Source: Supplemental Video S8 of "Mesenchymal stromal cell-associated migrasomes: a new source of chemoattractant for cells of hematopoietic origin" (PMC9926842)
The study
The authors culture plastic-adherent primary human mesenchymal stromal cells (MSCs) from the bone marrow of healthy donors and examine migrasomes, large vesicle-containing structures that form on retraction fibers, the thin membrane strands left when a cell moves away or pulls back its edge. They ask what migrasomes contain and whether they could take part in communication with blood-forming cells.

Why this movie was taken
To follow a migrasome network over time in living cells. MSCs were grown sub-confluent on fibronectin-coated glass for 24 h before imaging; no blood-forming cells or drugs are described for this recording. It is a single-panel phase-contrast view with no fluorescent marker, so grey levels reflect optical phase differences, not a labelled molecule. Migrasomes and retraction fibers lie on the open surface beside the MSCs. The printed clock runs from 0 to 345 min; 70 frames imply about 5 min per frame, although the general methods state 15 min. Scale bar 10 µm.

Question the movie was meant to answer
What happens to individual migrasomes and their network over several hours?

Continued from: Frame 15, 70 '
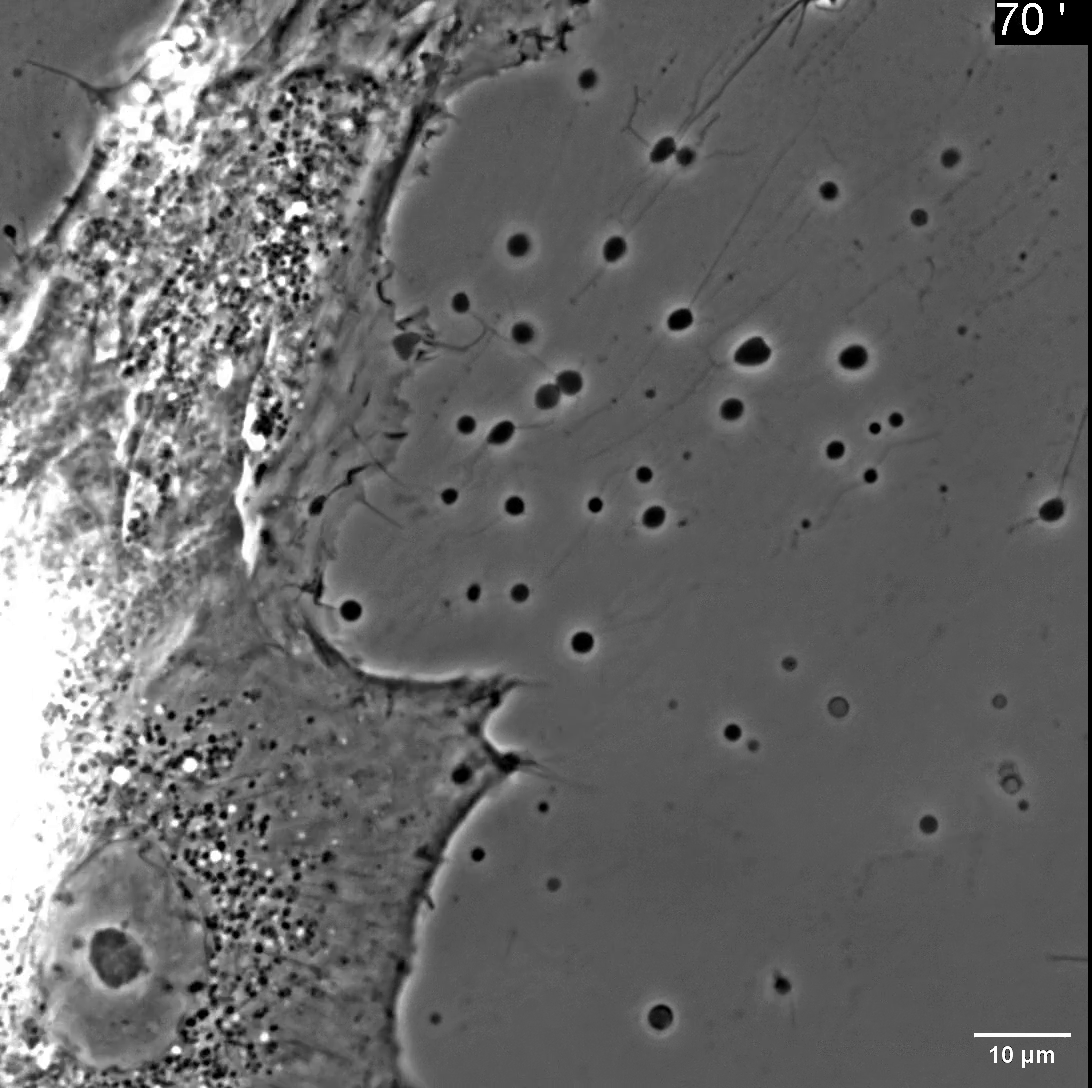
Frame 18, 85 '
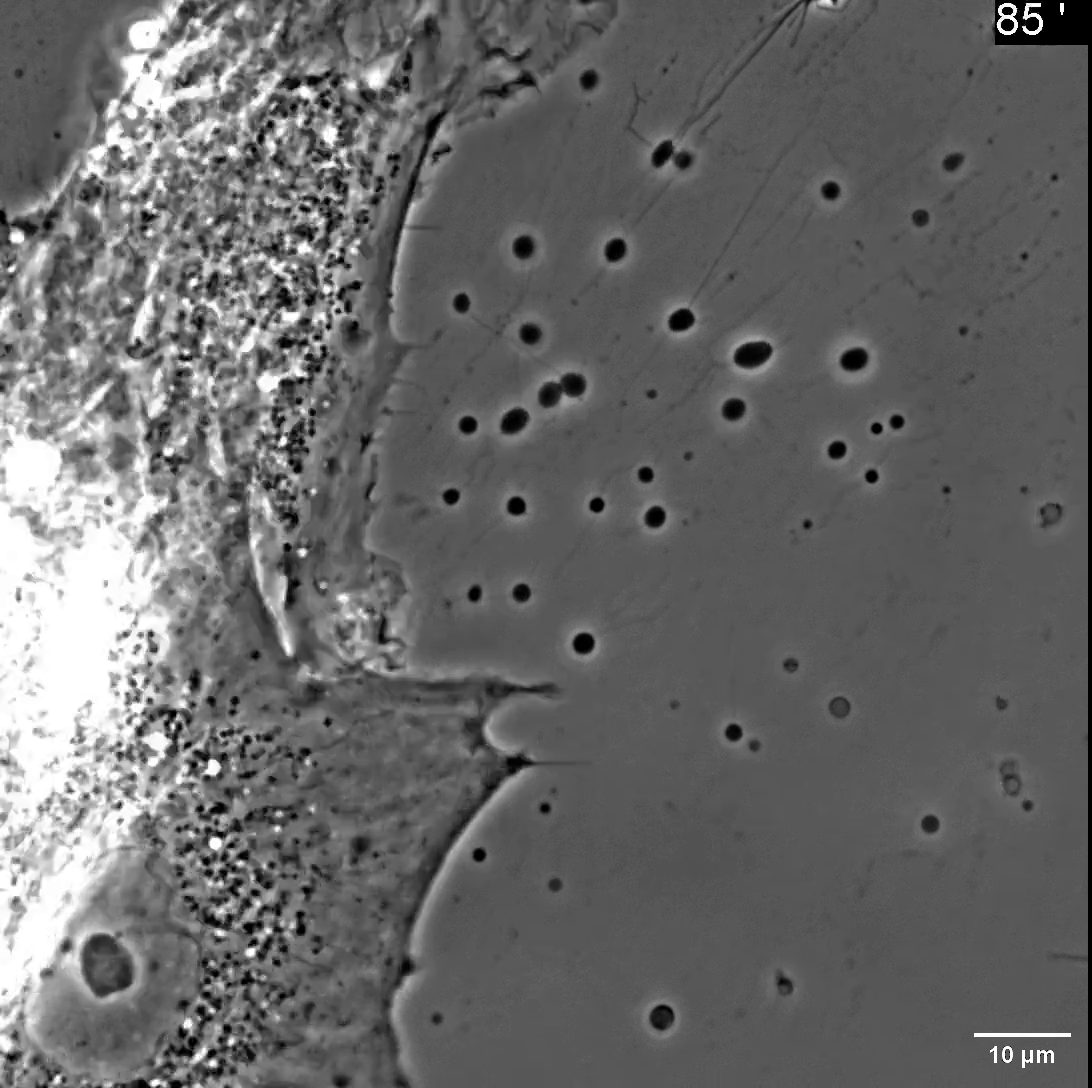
The large cell now gives the best evidence so far for uptake. The angular migrasome it had gripped rounds up within the margin by 75 min, then moves about 5-6 µm rearward toward the granule zone while becoming paler. The lower margin also spreads several µm. It reaches a dense migrasome near the junction at 75 min and has it behind curled ruffles by 80 min. At 85 min, phase-bright vesicles fill that spot and no distinct dense body remains. Ruffle-driven engulfment, perhaps with macropinocytosis, would explain this, though the digestion or fate of the content is unproven.

In the lower cell, the dense body behind the rim travels roughly 12 µm inward at a steady pace, near 0.8 µm/min, fading on the way. That direction favours transport inside the cell over simple overriding, while its upper tip extends about 4 µm.

Far from both cells, a migrasome held by a thick, straight fiber at 70 min is still dense at 75 min, when that fiber is already faint and no longer seen reaching it. By 80 min the fiber is gone and the body is a pale shell. Fiber failure therefore probably came first and may have led to the rupture, although 5-min intervals leave the link unproven. Most untouched migrasomes remain dense and nearly stationary.

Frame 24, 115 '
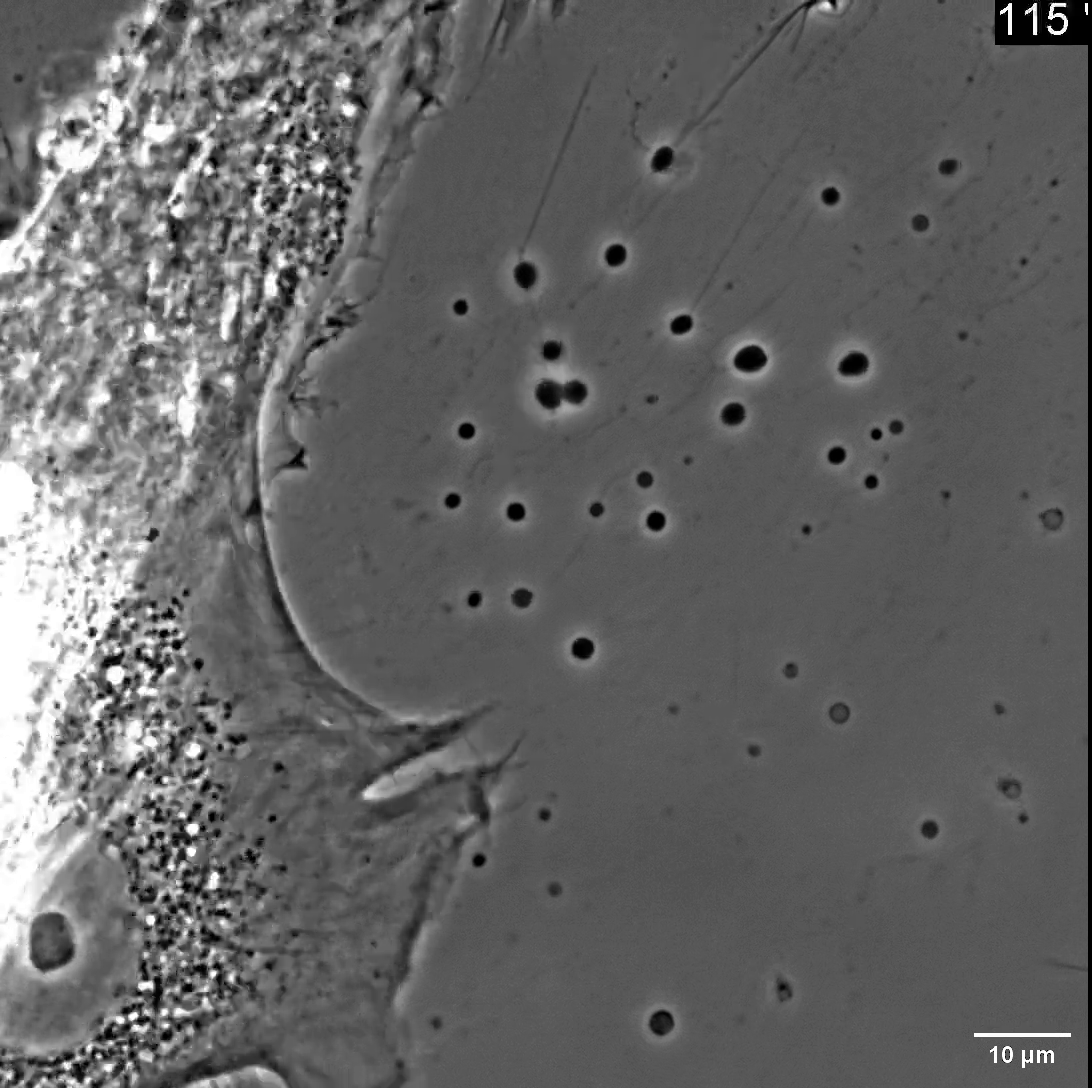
The stromal cells switch from advance to retreat, testing the earlier evidence for uptake. The large cell's lamella holds until about 95 min. A gap then opens at its flank and runs toward the junction, and by 115 min the margin has snapped back about 11 µm to a smooth, concave arc, probably as contractile tension overcame weakening adhesions. Slits split the lower cell's corner from 100 min, and its nucleus shifts about 6 µm away from the field.

The vacated ground bears no dense migrasomes, not even where one was covered near 80 min. Mere overriding should have exposed it again, so uptake or destruction is more likely. This retraction leaves few fibers and no obvious new migrasomes.

A migrasome reached by the upper lamella disappears as that edge withdraws, leaving a straight fiber to another, which shifts about 2 µm. In the central row, two migrasomes apparently fuse by 100 min. Elsewhere one of a touching pair pales to a ghost, and another dense body vanishes beyond either cell, probably by leakage and detachment respectively.

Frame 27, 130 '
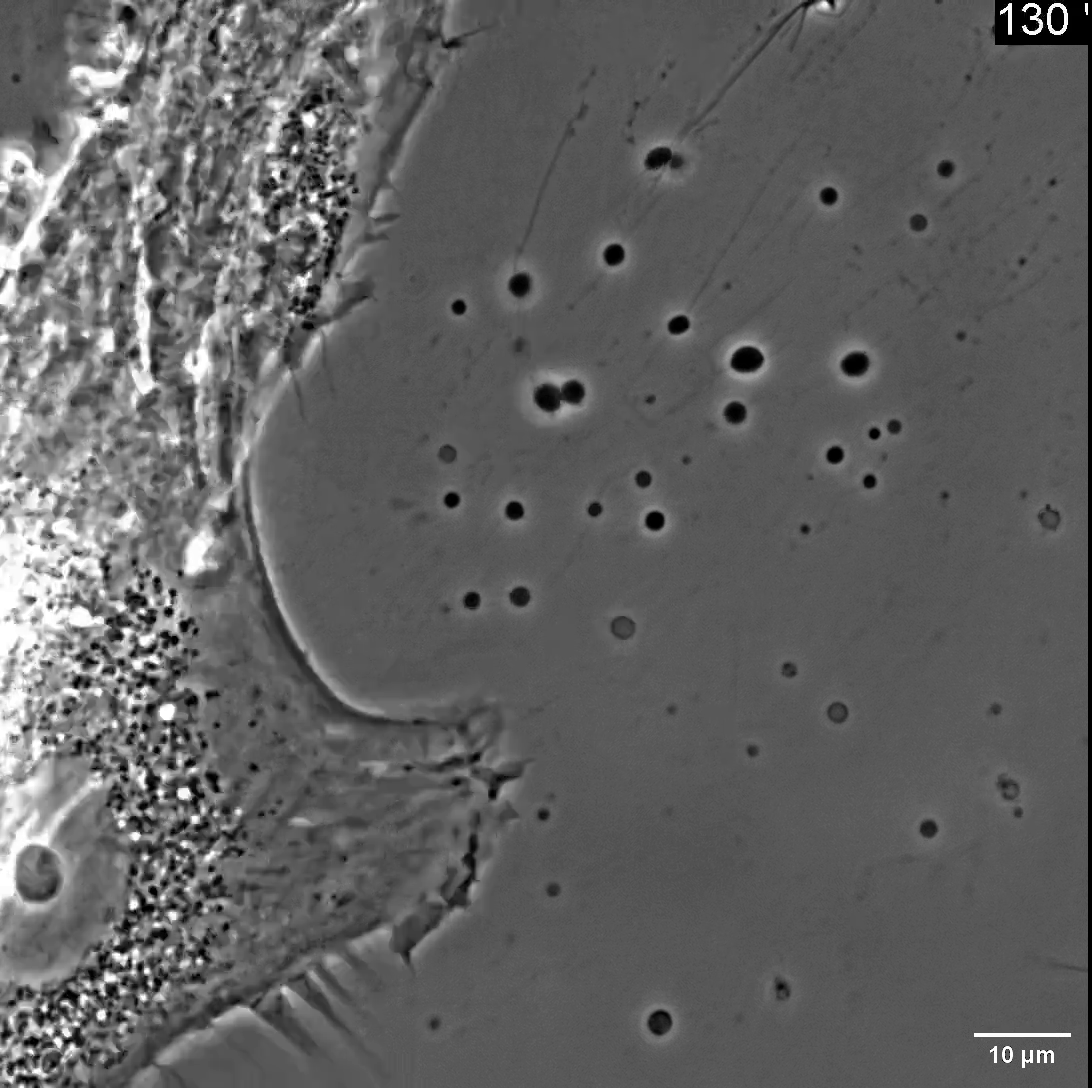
The lower cell appears to be shifting its body toward the large cell, and its trailing edge is laying down new retraction fibers. Its nucleus moves steadily, about 7 µm in 15 min, while the rear border holds until 125 min and then snaps in within 5 min, leaving tapered strands on the glass. Adhesions there probably yielded suddenly; no migrasomes have swelled on these strands yet. The split corner meanwhile closes and ruffles again, and by 130 min its flank covers a migrasome that had lain beside it. The large cell draws back slightly, trailing short fibers.

Untouched migrasomes keep leaking, and one now hints at the order of events: it slides about 2 µm while still dense, then pales by 125 min and stays put, consistent with tether release before rupture. Another pales and jumps about 5 µm within a single 5-min interval. A third nears its neighbour, then vanishes; fusion or leakage is possible, as a faint spot remains nearby at 130 min.

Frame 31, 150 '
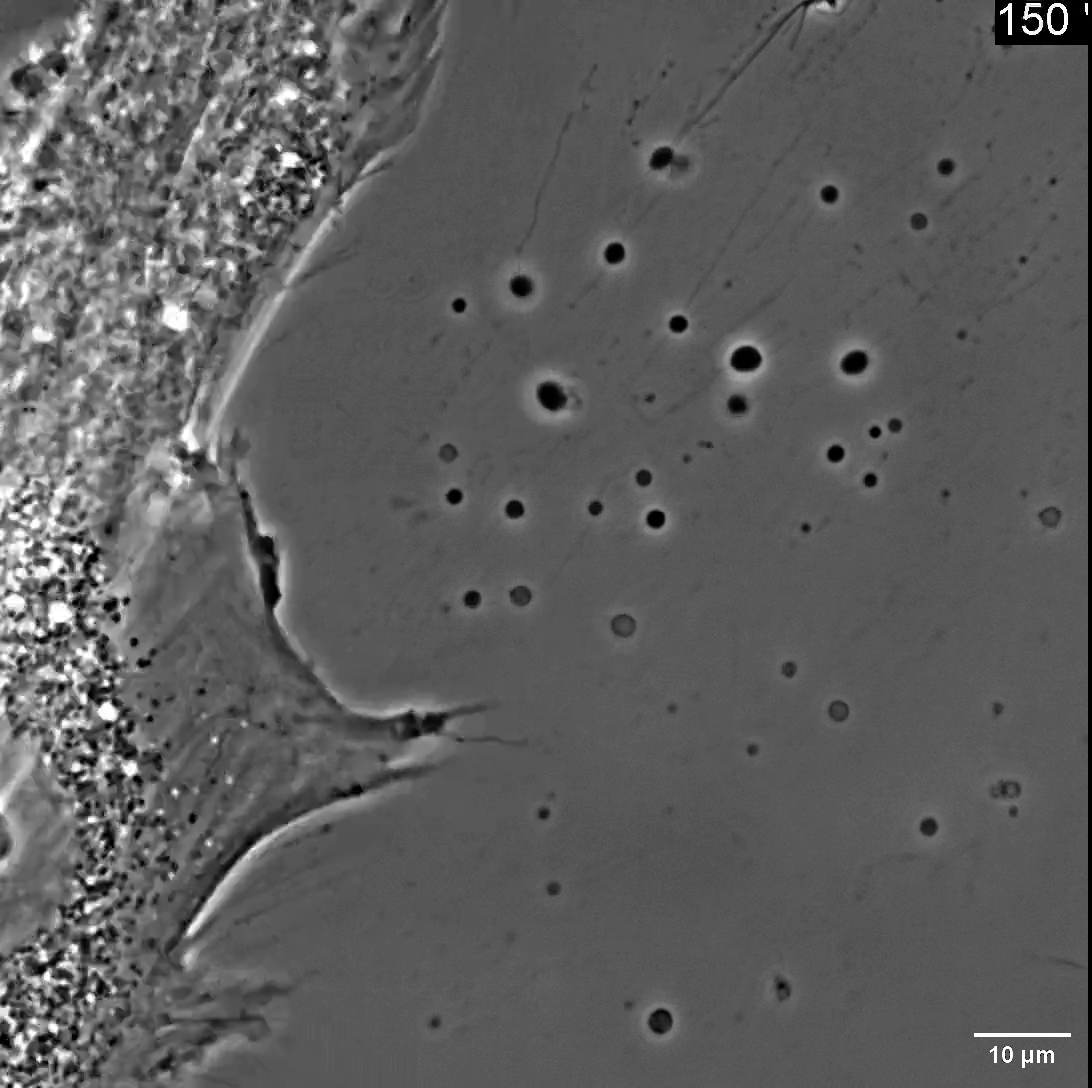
The lower cell is pulling out of the migrasome field, and its corner narrows into a tail, but not by contraction alone. The corner's outer flank frays into tapered strands by 135 min and collapses by 140 min, when a narrow, thick process has shot out about 13 µm past the frayed corner. It shortens again by 145–150 min, trailing thin fibers. By 150 min the flank is a smooth concave arc up to about 20 µm back, with the nucleus drifting out of view. Contractility probably outpulled the flank adhesions while a brief protrusion and its fibers kept a hold at the tip. The new strands fade with no clear migrasomes, at most a small dark bead close to the flank, so retraction alone has not been enough here so far. The vacated flank also exposes no dense migrasome, again favouring uptake or destruction over simple covering.

The large cell loses its spiky margin abruptly between 145 and 150 min, leaving a straight, taut edge.

Leakage is abrupt and individual. One member of a touching pair pales by 135 min and fragments, while its neighbour stays dense, implying separate membranes; contact does not ensure fusion. Another becomes a pale shell by 135 min, while most remain dense and in place.

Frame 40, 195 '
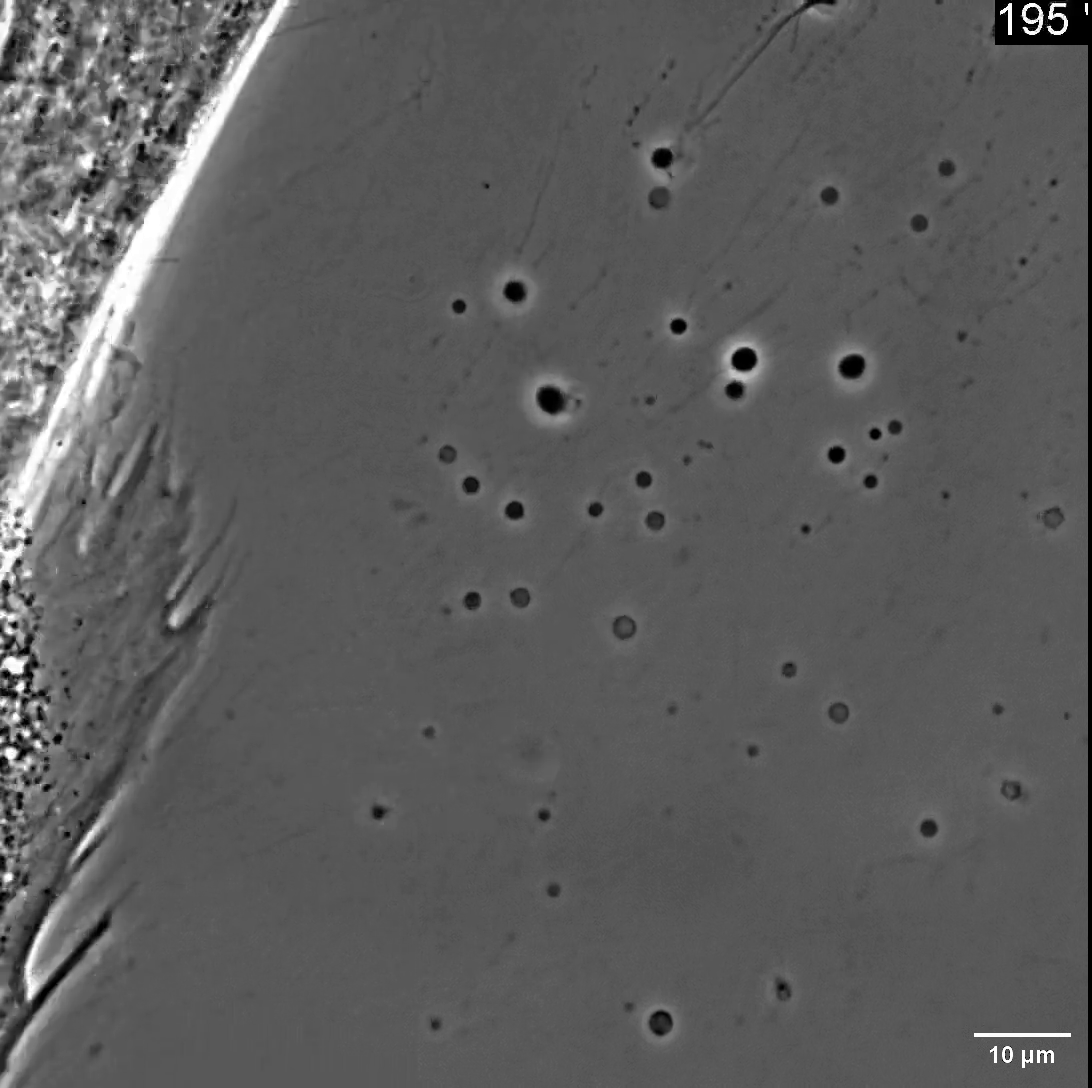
The tail of the lower cell lets go, and the ground it leaves begins to carry new bodies. The tail is a narrow strand at 155–160 min, shortens by 165 min and is gone by 170 min, probably as adhesions at its tip yielded to contraction. By 160 min a dense bead about 1 µm across sits on a fresh strand beside the tail. It slides about 3 µm away from the cell by 175 min, loses its strand and stays dense and compact. Because it lies on newly drawn membrane it is probably a new migrasome, though a tail remnant is possible. On ground the tail itself had covered, nothing is visible up to 185 min; a second body is a faint spot at 190 min and a clear one, about 1 µm wide, at 195 min.

The large cell draws back about 12 µm behind a straight, taut edge whose brighter halo suggests thickening. Its branched strands at 165 min vanish within 5 min, and the vacated ground again exposes no field of stored migrasomes. The lower cell loses its tail but keeps a flat sheet beside the large cell, so it has not left.

Leakage continues far from the cells: at least three dense migrasomes pale in place between 155 and 180 min. Another jumps about 8 µm along the fiber direction between 170 and 175 min, arrives still dense and pales by 180 min, so it broke free before it lost its content. Older shells persist, so emptied membrane outlasts its content by hours.

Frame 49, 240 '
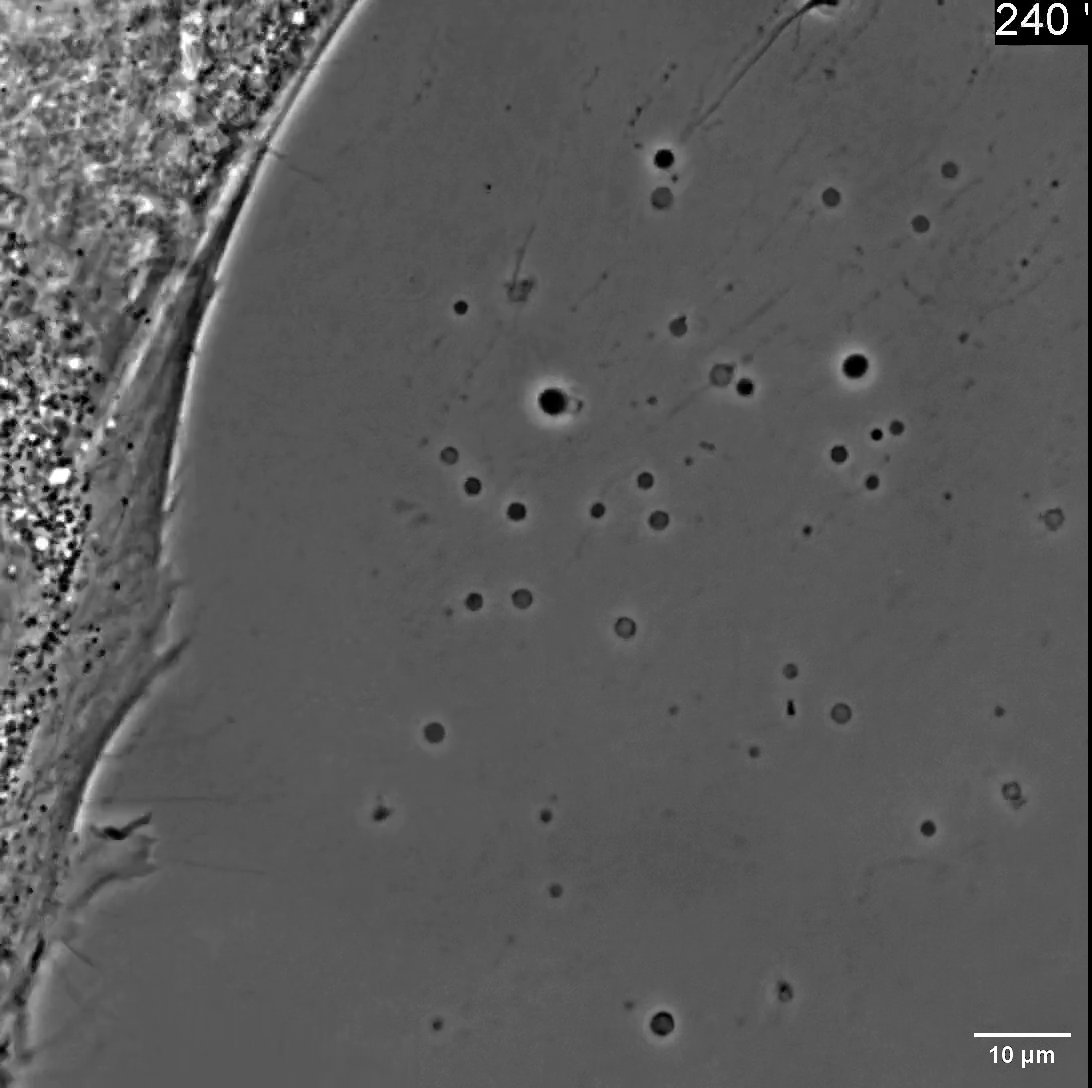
The margin spreads again, and far from it a new body grows to migrasome size. The advancing sheet is probably the lower cell's: it is continuous with the flat lamella left beside the large cell, and that cell's crisp granules travel with it, about 25 µm along the large cell's flank by 240 min. The boundary between the two cells is hard to follow, so this remains a likely reading. Spikes at 200 min give way to ruffles by 210 min, then small flaps that come and go, until the edge becomes a smooth arc backed by a dark band, perhaps bundled actin under tension. The lower margin falls back, leaving fine strands without visible migrasomes before a ruffle reappears.

On the track of the lost tail, the small body doubles in diameter, from 1.0 µm at 195 min to 2.0 µm at 225 min, then stops growing. It enlarges smoothly and touches no neighbour, so merger or a focus change explains this poorly. No fiber to it is visible. It is probably a new migrasome swelling on residual membrane, by inflow through a fiber too thin to see or by osmotic uptake.

Leakage continues well ahead of the sheet. Between 210 and 220 min two large dense migrasomes pale. One becomes a crumpled shell with a fiber still leading to it, so complete tether loss is not required for rupture. The other shifts about 2–3 µm while its touching neighbour stays dense. A third pales by 225 min. The advancing edge remains over 20 µm away, so direct contact is unnecessary.

